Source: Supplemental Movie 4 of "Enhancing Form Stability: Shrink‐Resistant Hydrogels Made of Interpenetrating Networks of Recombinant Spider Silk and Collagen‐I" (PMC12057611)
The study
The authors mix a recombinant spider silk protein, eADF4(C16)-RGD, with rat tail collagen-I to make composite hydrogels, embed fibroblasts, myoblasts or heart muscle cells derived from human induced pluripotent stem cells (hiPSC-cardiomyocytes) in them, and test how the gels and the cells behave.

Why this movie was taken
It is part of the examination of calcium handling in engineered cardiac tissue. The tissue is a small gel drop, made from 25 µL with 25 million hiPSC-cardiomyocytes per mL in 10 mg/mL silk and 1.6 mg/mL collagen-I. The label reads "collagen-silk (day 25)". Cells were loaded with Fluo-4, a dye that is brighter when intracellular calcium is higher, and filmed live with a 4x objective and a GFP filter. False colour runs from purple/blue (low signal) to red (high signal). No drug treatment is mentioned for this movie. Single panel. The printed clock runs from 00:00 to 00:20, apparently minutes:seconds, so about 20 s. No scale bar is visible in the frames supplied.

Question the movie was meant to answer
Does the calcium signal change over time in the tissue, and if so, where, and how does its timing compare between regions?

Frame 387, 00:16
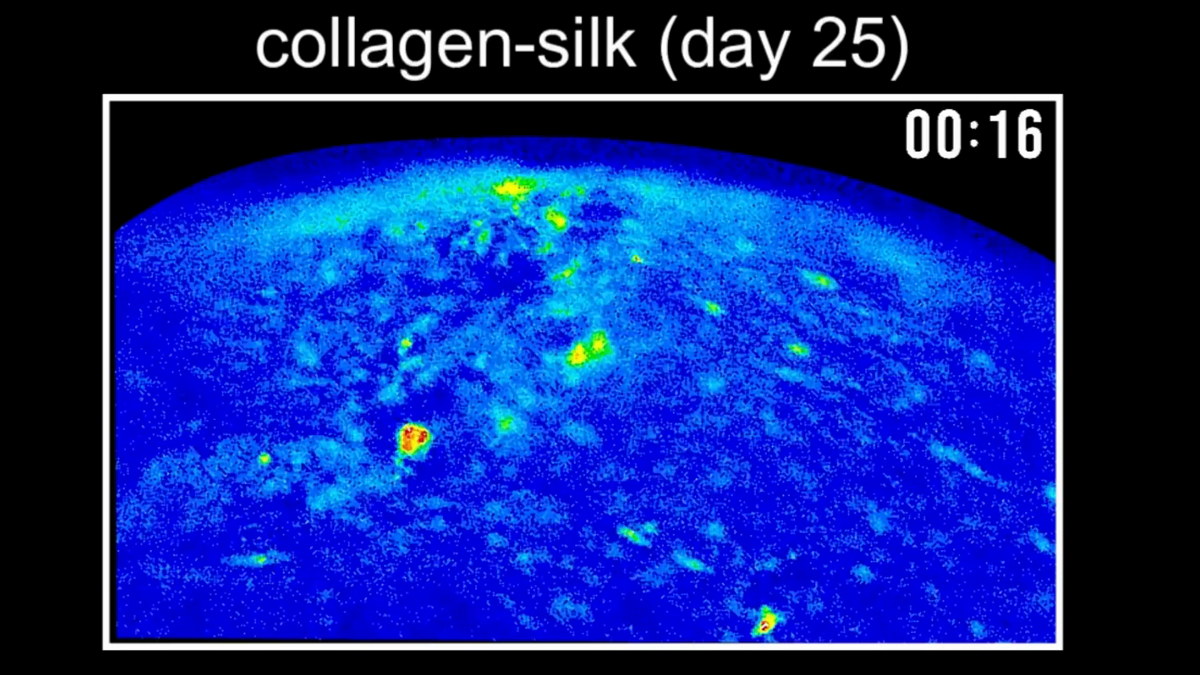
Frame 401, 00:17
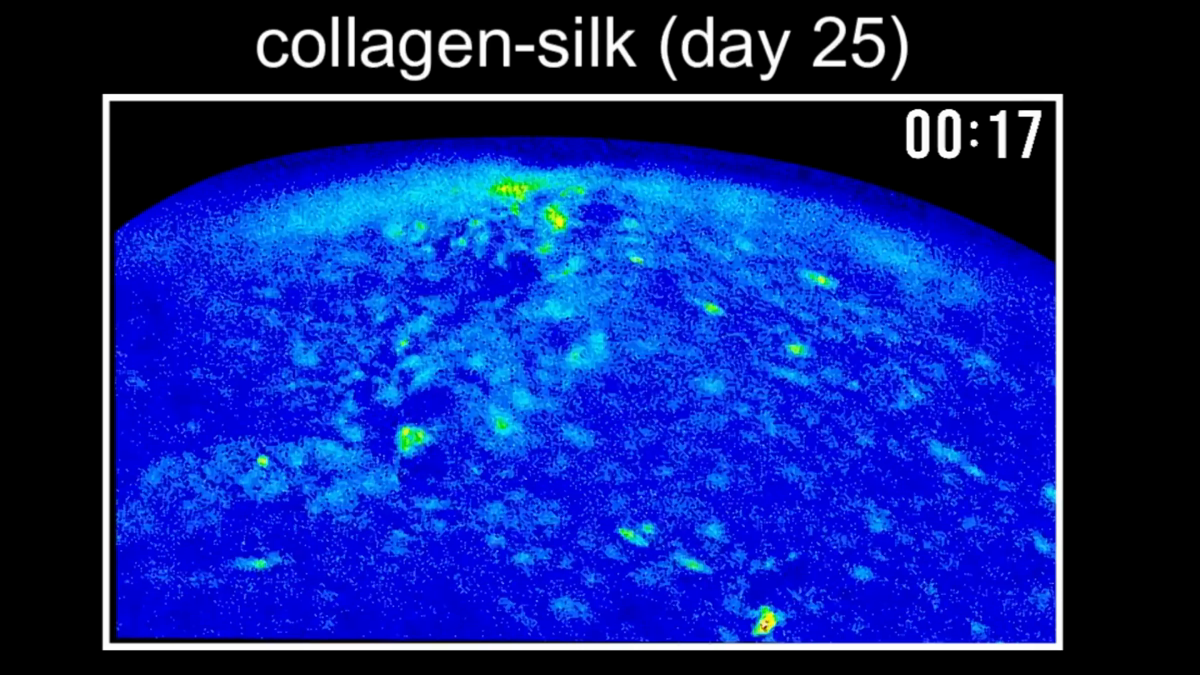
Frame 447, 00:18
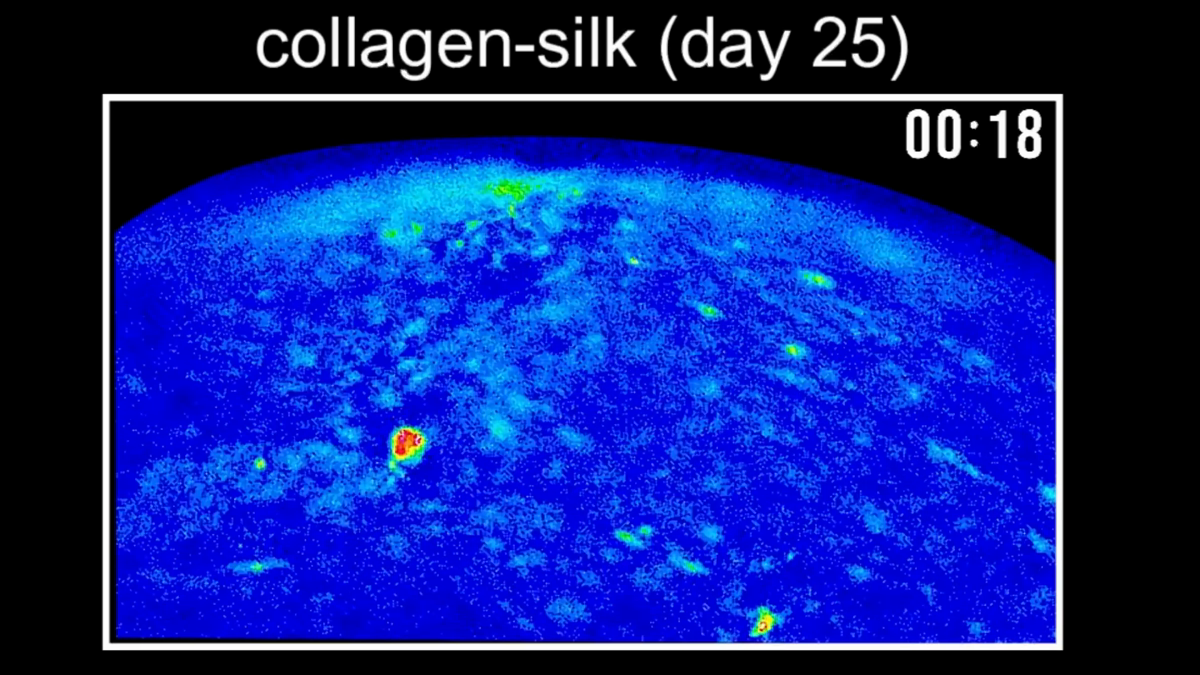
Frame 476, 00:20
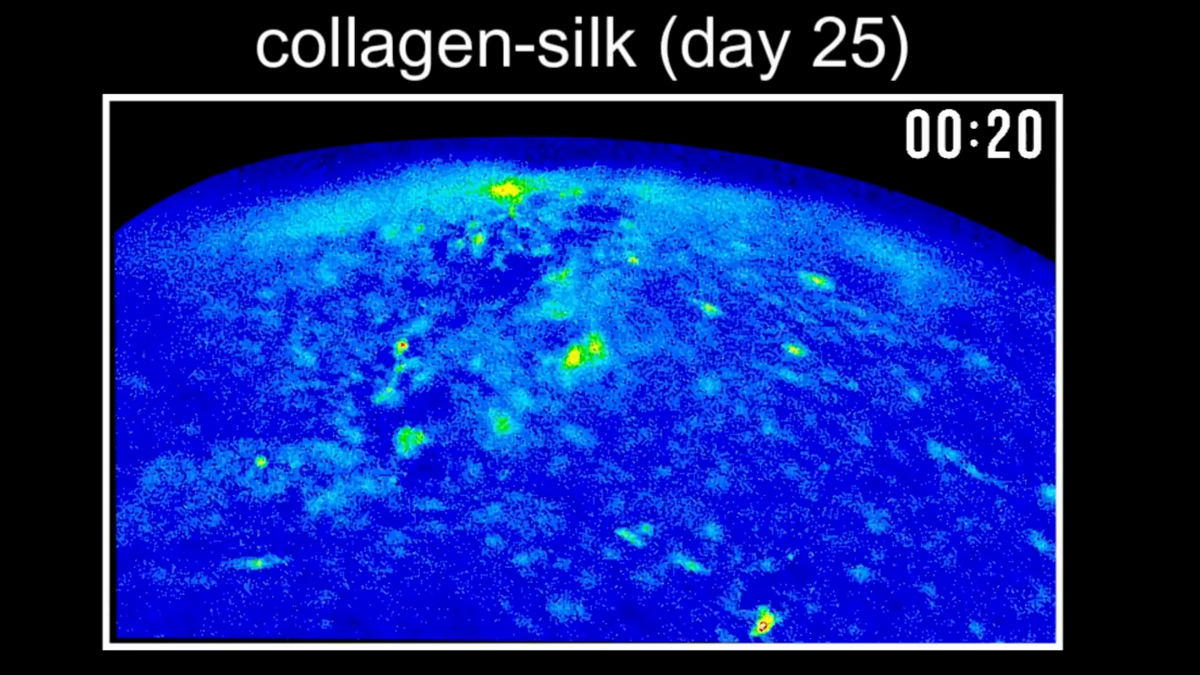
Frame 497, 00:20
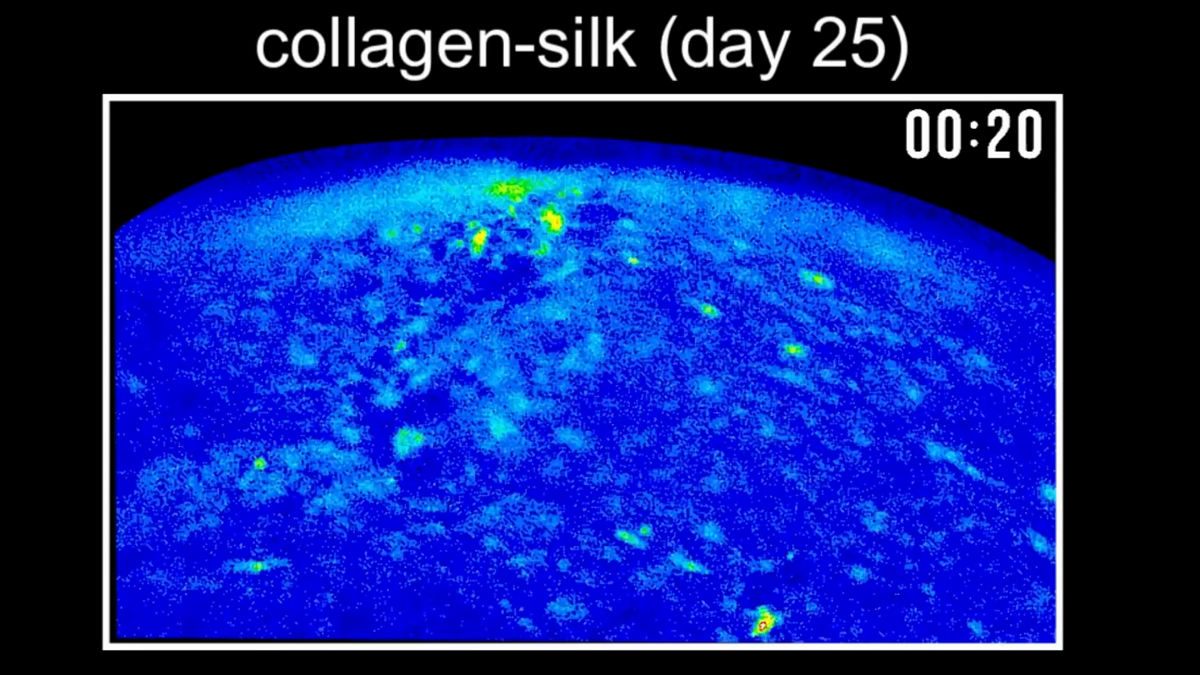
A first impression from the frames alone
The fifth wide beat comes early and the activation order changes with it, and the new order persists in the sixth. The wide group beats at nearly constant intervals near 3.5 s, except the fifth beat, which comes about 0.3 s early. In that beat the opposite flank rises before the centre, although it rose about with the pair earlier. The sixth beat returns to the longer interval but keeps the early opposite flank. In cardiac tissue generally, a change in timing together with a change in route points to a second pacemaker capturing or a conduction path opening (established knowledge). Which applies here is inference, and the image interval is close to the lead being measured.

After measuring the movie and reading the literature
Early beat starts from a different side
In a lab-grown piece of human heart tissue, one of six calcium beats came early and rose first on the opposite side, probably because a competing natural pacemaker fired first, and the next beat was in between the two patterns.

The wide group in this one cardiac gel beats six times; one of the six is early. I reduced the movie to its 140 real images, turned false colour into a brightness scale, registered it and timed the half-rise of each region.

The observation holds. Beats 1-4 are 24.4-25.0 images apart; beat 5 comes after 22.7 and beat 6 after 25.3. In beats 1-4 the margin cluster and far right rise first and the left flank rises 0.1-0.5 image after the central pair. In beat 5 the left flank rises 1.3 images before the pair and 0.9 before the far right, and the gradient across the field changes sign. The left shift is several times the simulated error and survives removal of diffuse light and of registration. Lost frames are not the cause: a separately beating spot keeps its 28-29 image period throughout.

One part needs correcting. Beat 6 keeps the left ahead of the pair by 0.5 image, but left and far right are then nearly simultaneous. The order is intermediate, not the beat-5 order.

The cause is untested. I favour a shift of the leading pacemaker, or a second one, between margin and inner left flank (about 65%): the beat is early, it is earliest in its cycle on the left, and the rhythm is mostly reset afterwards. Several measurements go against it. The margin is still tied for first; the inner left still leads the outer left in six of six beats; the right side hardly moves against the pair; and the margin-to-left delay stays short in beat 6. A newly opened path would explain the last point, but not the early timing (about 20%). Sampling is one image against a lead of one to two.

The paper calls the calcium peaks synchronous. Its Fig. 6C, apparently the same recording, plots the early fifth beat and, by eye, the grey trace moving ahead of the orange one in that beat. The effect is in print but not discussed in what I read. The figure implies about 0.10 s per image against 0.143 s on the movie clock, so absolute times are uncertain by 1.4-fold.

The five other movies opened show contraction only, so order cannot be tested; some beat unevenly, others steadily.

Pacemaker relocation between consecutive beats is documented in stem-cell cardiomyocyte monolayers (PMC8920264) and resetting in hiPSC spheroids (PMC12900431). What remains new is one example in a 3D material. Its main value is as a caution about "synchronous" and about the clock. Faster voltage imaging over many beats would be needed to place the origin.

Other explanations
1. New conduction path from margin to left flank, same pacemaker: about 20%. For: margin-to-left delay drops from 1.1-1.7 images to 0.29 and 0.46 and stays low in 2 of 2 later beats; margin tied for first. Against: does not by itself make the beat early; it needs a chance early firing of the same pacemaker as well.

2. Trigger by a separately beating group: about 7%, untested. The left filament fires about 6 and 5 images before beats 5 and 6 (onsets 101.1-101.2 and 127.6-127.8). But the nearby bright cell fires at a similar lead before beat 2 (29.4) and beat 5 (102.3), and beat 2 is normal. Two post hoc coincidences.

3. Dropped camera frames: under 2%. The upper-right spot beats every 28.3, 28.8, 28.2, 28.8 images across the same gap; decays are smooth. Missing frames cannot reverse flank order.

4. Noise, motion, display scale, out-of-focus light or sampling phase: about 5%. Registered, unregistered and local-contrast traces agree and the change exceeds simulated error; the published traces show a matching shift by eye.

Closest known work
Nearest: PMC8920264 (opened by passages): stem-cell-derived cardiomyocyte monolayers on electrode arrays; defines and measures "pacemaker translocations", relocation of the pacemaker region across consecutive beats. Same: spontaneous change of apparent origin between beats. Differs: 2D, electrical, statistics of quiet periods. Left as new: one calcium example in a 3D silk-collagen gel, with an early beat and an intermediate next beat.

PMC12900431 (opened by passages): phase resetting of hiPSC-cardiomyocyte spheroids and parasystole models of competing pacemakers. Same: competing oscillators, resetting. Differs: imposed stimuli and modelling.

PMC9541716 (opened by passages): beat variability in murine cultures; discusses ectopic activity in engineered tissue. Differs: species, preparation, no such event in the passages read.

PMC9135279 (abstract only): software including pacemaker origin estimation and spatiotemporal instability.

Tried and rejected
Treating the 500 frames as independent samples: rejected, only 140 different images. First pair coordinates were wrong and gave a noise trace; corrected. Dropped frames: rejected by independent spots. Motion and blur: rejected by unregistered and local-contrast traces. Far-left origin: not supported. Filament or bright-cell trigger: not established. Late right flank as a clear second sign: weakened, since the right side hardly moves against the pair. Activation order in the contraction movies: not attempted, only intervals. One tile tally crashed and was rerun.

